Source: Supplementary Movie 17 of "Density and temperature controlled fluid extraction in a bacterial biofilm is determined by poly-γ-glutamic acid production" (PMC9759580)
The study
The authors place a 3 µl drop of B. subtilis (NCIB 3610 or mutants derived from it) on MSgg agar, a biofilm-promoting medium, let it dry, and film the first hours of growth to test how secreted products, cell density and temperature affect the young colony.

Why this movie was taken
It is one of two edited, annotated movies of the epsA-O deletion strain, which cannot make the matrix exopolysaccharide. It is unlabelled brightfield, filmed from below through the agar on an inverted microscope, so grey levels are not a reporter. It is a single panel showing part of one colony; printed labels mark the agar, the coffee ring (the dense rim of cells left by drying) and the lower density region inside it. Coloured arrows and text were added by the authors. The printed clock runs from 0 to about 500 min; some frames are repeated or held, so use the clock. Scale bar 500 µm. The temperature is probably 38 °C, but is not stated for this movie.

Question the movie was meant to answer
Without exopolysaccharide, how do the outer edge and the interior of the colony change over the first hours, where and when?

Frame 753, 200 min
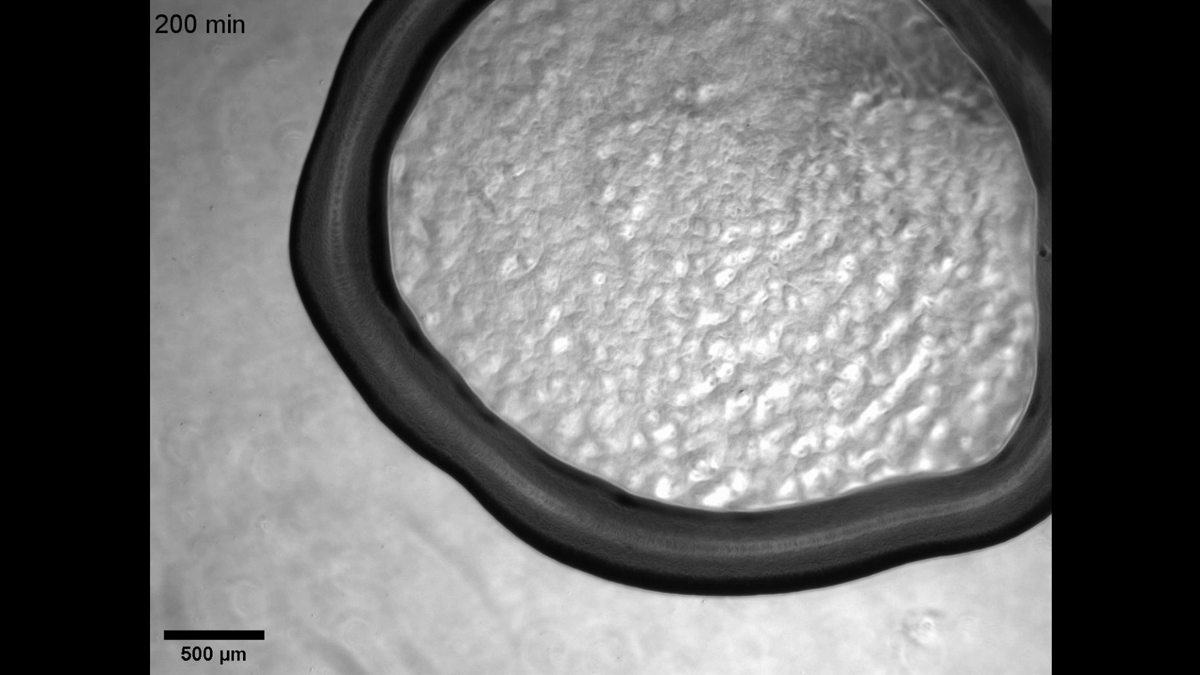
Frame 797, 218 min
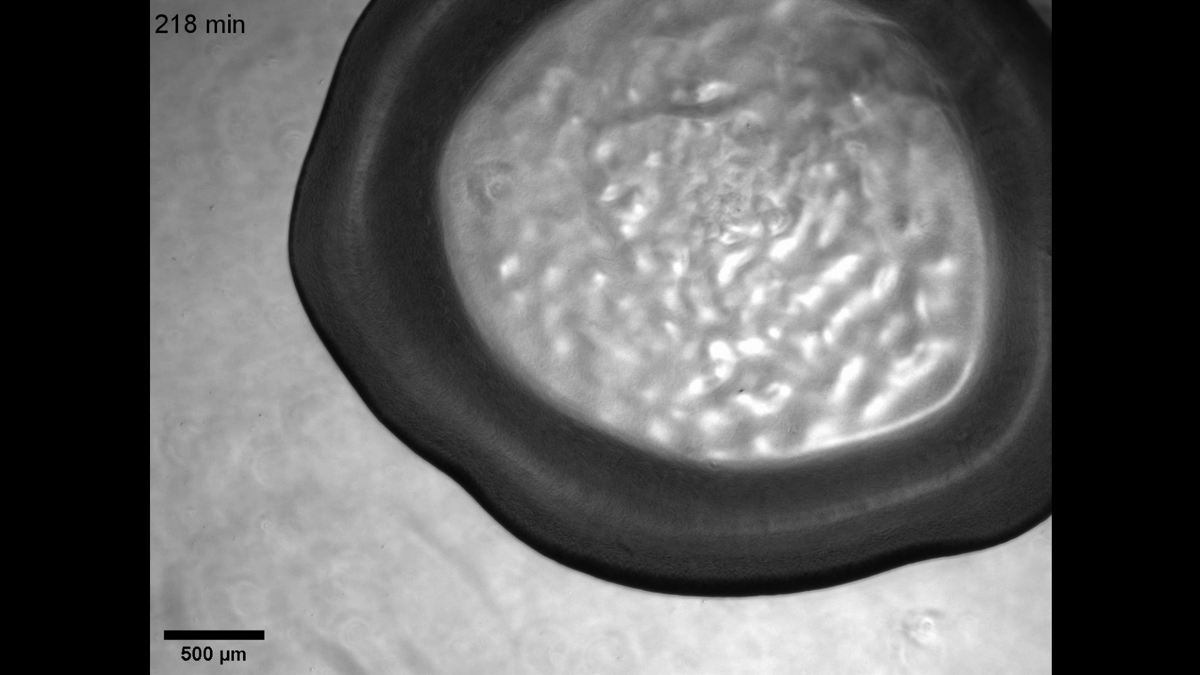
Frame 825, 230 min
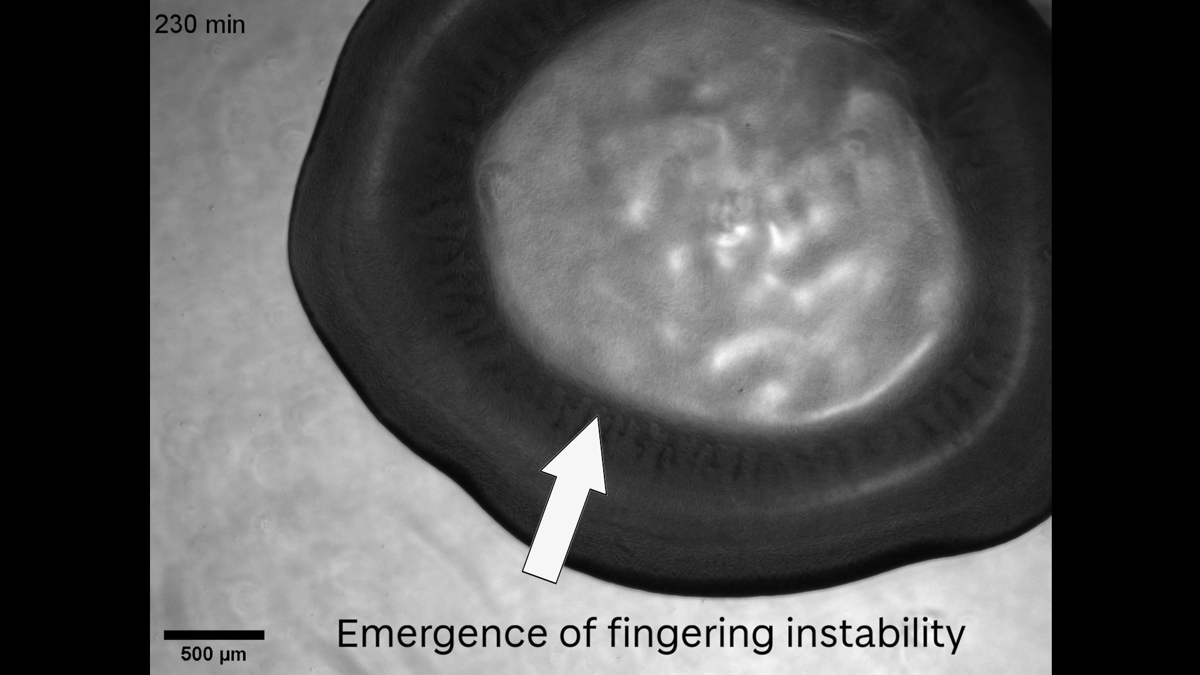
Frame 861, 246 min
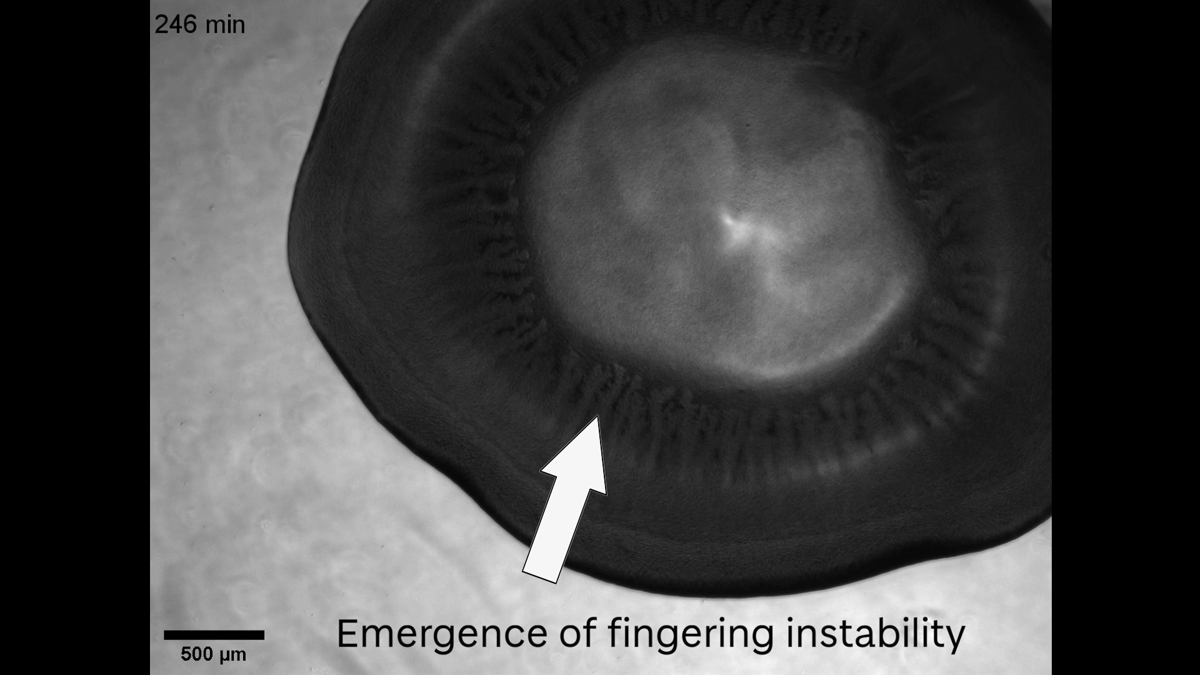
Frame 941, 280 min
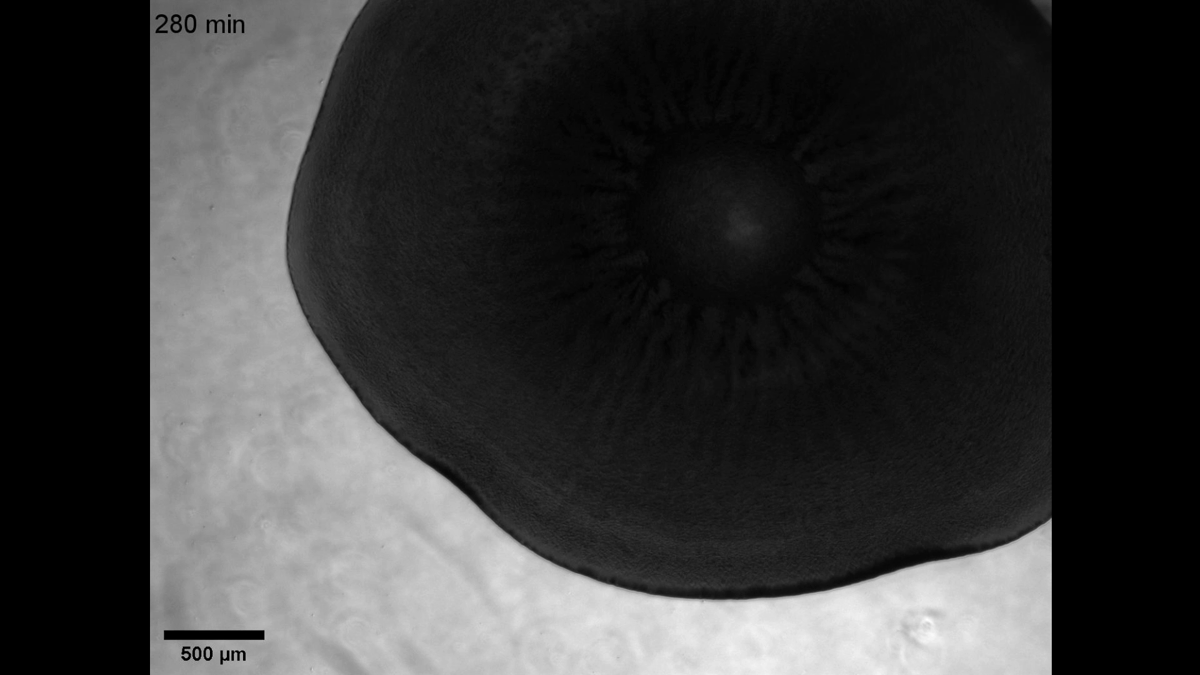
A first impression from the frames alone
Motility arrest retraces the flooding front with a nearly constant delay in the outer millimetre, then comes early in the centre. Both fronts move inward at about the same speed (flooding about 15 µm/min, arrest about 16 µm/min). On the left flank, about 500 µm from the edge floods at 200 min and about 550 µm is still at 390 min. About 750 µm floods at 218 min, which extrapolates to about 1050 µm near 238 min, and about 1050 µm is still at 420 min. The lag is therefore about 180–195 min at each depth. Inference: arrest may be a phase wave, in which each zone stops a fixed time after it was wetted, with no signal passing between neighbours. This challenges the notes' preference for triggering. The centre breaks the rule: the film closed at about 292 min and cells stilled at about 426–436 min, a lag of only about 135–145 min. Discrete start sites along the margin also fit the rule poorly, so a timer plus a shared threshold may both act.

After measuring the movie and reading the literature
Colony goes still about 3.5 hours after flooding
In one exopolysaccharide-free Bacillus colony, spots in the outer millimetre went still about 210 minutes after fluid set their cells moving, but the middle stopped together regardless of when it flooded, so a local timer alone does not explain the stopping.

Whether each zone of this colony stops a fixed time after wetting needs a test the movies do not contain: delayed local flooding, or a cut ahead of the front. Everything here about epsA-O rests on one colony. Of five other movies opened, two show that same colony, two end before arrest, and one is wild type.

The observation holds. I timed motility from loss and return of 2-min image similarity in the clean copy, Movie 12. Between 300 and 1100 µm from the edge, 20,239 of 21,281 map points (95%) went still 195-225 min after they began to move, median 210. The lag drifts from about 218 to 200 min with depth. In the core, 8,748 points flooded from 251 to 285 min stopped at 423-439 min regardless of flooding time (r = 0.03).

A local timer alone is not supported. The core breaks it. The lower-right margin site flooded with its neighbours yet stopped 10-18 min earlier. Brightness doubled almost together, at about 396 min in the core and 400 min outside; in the core this came at least 10 min before arrest at 8,700 of 8,748 points. I read that as a colony-wide change followed by edge-led arrest, about 60%. The cause is untested, and brightening could be settling or thinning.

Several results weaken my reading. Outer brightening led arrest by 10 min or more at only 12,432 of 21,281 points, and predicted it weakly (r = 0.35). Flood time beats depth as a predictor before the core (R2 0.735 against 0.588). A rotated-map test that first seemed to speak against a timer proved inconclusive on common points. After smooth trends are removed, local flood time barely predicts arrest (r = 0.07), but over 80 blocks the interval is wide (-0.18 to 0.46). A timer overridden by a colony-wide event remains possible, about 20%.

In wild type, one colony, the lag falls from 148 min at 210 µm to 6 min at 510 µm, and activity ends later nearer the rim over that range. That agrees with the paper's text. Outermost and deepest rings break the order, activity there is weak, and annotation tints affect times near 356-360 min. EPS is present, so this limits generality only.

The source plots both fronts in Fig. 3c; an offset near 200 min can be read by eye. Figs 1, 2, 4 and 6 and the supplement do not give it. What is left is the position-by-position lag and its failure in the core.

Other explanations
1. Pure local timer (phase wave): about 7%. For: 95% of outer points lie within 195-225 min, and flood time beats depth as predictor. Against: core lag falls to about 146 min; the lower-right site; near-simultaneous brightening. In wild type the lag falls from 148 to 6 min between 210 and 510 µm.

2. Local timer overridden by a colony-wide event: about 20%. Fits the outer lag and core synchrony. Against: lower-right site stops early without early flooding; residual test finds no clear link (but cannot exclude a moderate one).

3. Triggered wave from margin sites alone: about 9%. For: two discrete sites; adding distance from them raises R2 from 0.735 to 0.805. Against: distance alone explains about 20%, and the core stops almost at once. A wave starting from the whole margin is less well excluded: depth alone gives R2 0.588 before the core.

4. Measurement artefact: about 4%. Against: normalised correlation, clean copy, steady agar background, threshold checks. Remaining limit: imaging from below may sample the agar side only.

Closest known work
Nearest: PMC9759580 (source, opened). Same strain and fronts; Fig. 3c plots both. Left as new: the lag mapped by position in one colony, its breakdown in a core that stops together, and near-simultaneous brightening before the core stops.
PMC9200279 (opened, keyword passages): B. subtilis swarms stop by stationary aggregates seeded by immotile EPS-producing cells. Same: arrest from discrete sites. Differs: EPS present, swarm plates, no lag from flooding.
PMC6491038 (opened, keyword passages): theory of swarms and films with osmotic fluid uptake; nutrient depletion stops biofilm growth. Differs: no arrest front.
PMC7963483 (abstract only): kanamycin-induced swarm-to-biofilm transition.
PMC6299137 (abstract only): UV-imposed active-passive interfaces in Serratia swarms.
PMC3000366 (abstract only): EpsE clutch, excluded here by the source authors.

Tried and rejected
Rotating the flood map as a null: I first read this as strong evidence against a timer, but the rotated maps used different points. On 12,572 common points the true alignment (lag SD 6.9 min) beats turns of -15°, -30°, 30° and 45° (7.1-8.4) and -45° (8.6), and only +15° is slightly better (6.8); the test is inconclusive and I no longer rely on it.
First clock count was wrong; corrected to match all printed anchors checked.
Movie 21 as an all-at-once flooding test ends before arrest; Movie 18 ends at 198 min.
Correlation mapping of Movie 6 was too weak, so ring-averaged normalised difference was used.
Brightness-timed flooding gives a similar outer lag, but the core darkens before it moves, so texture timing was preferred.

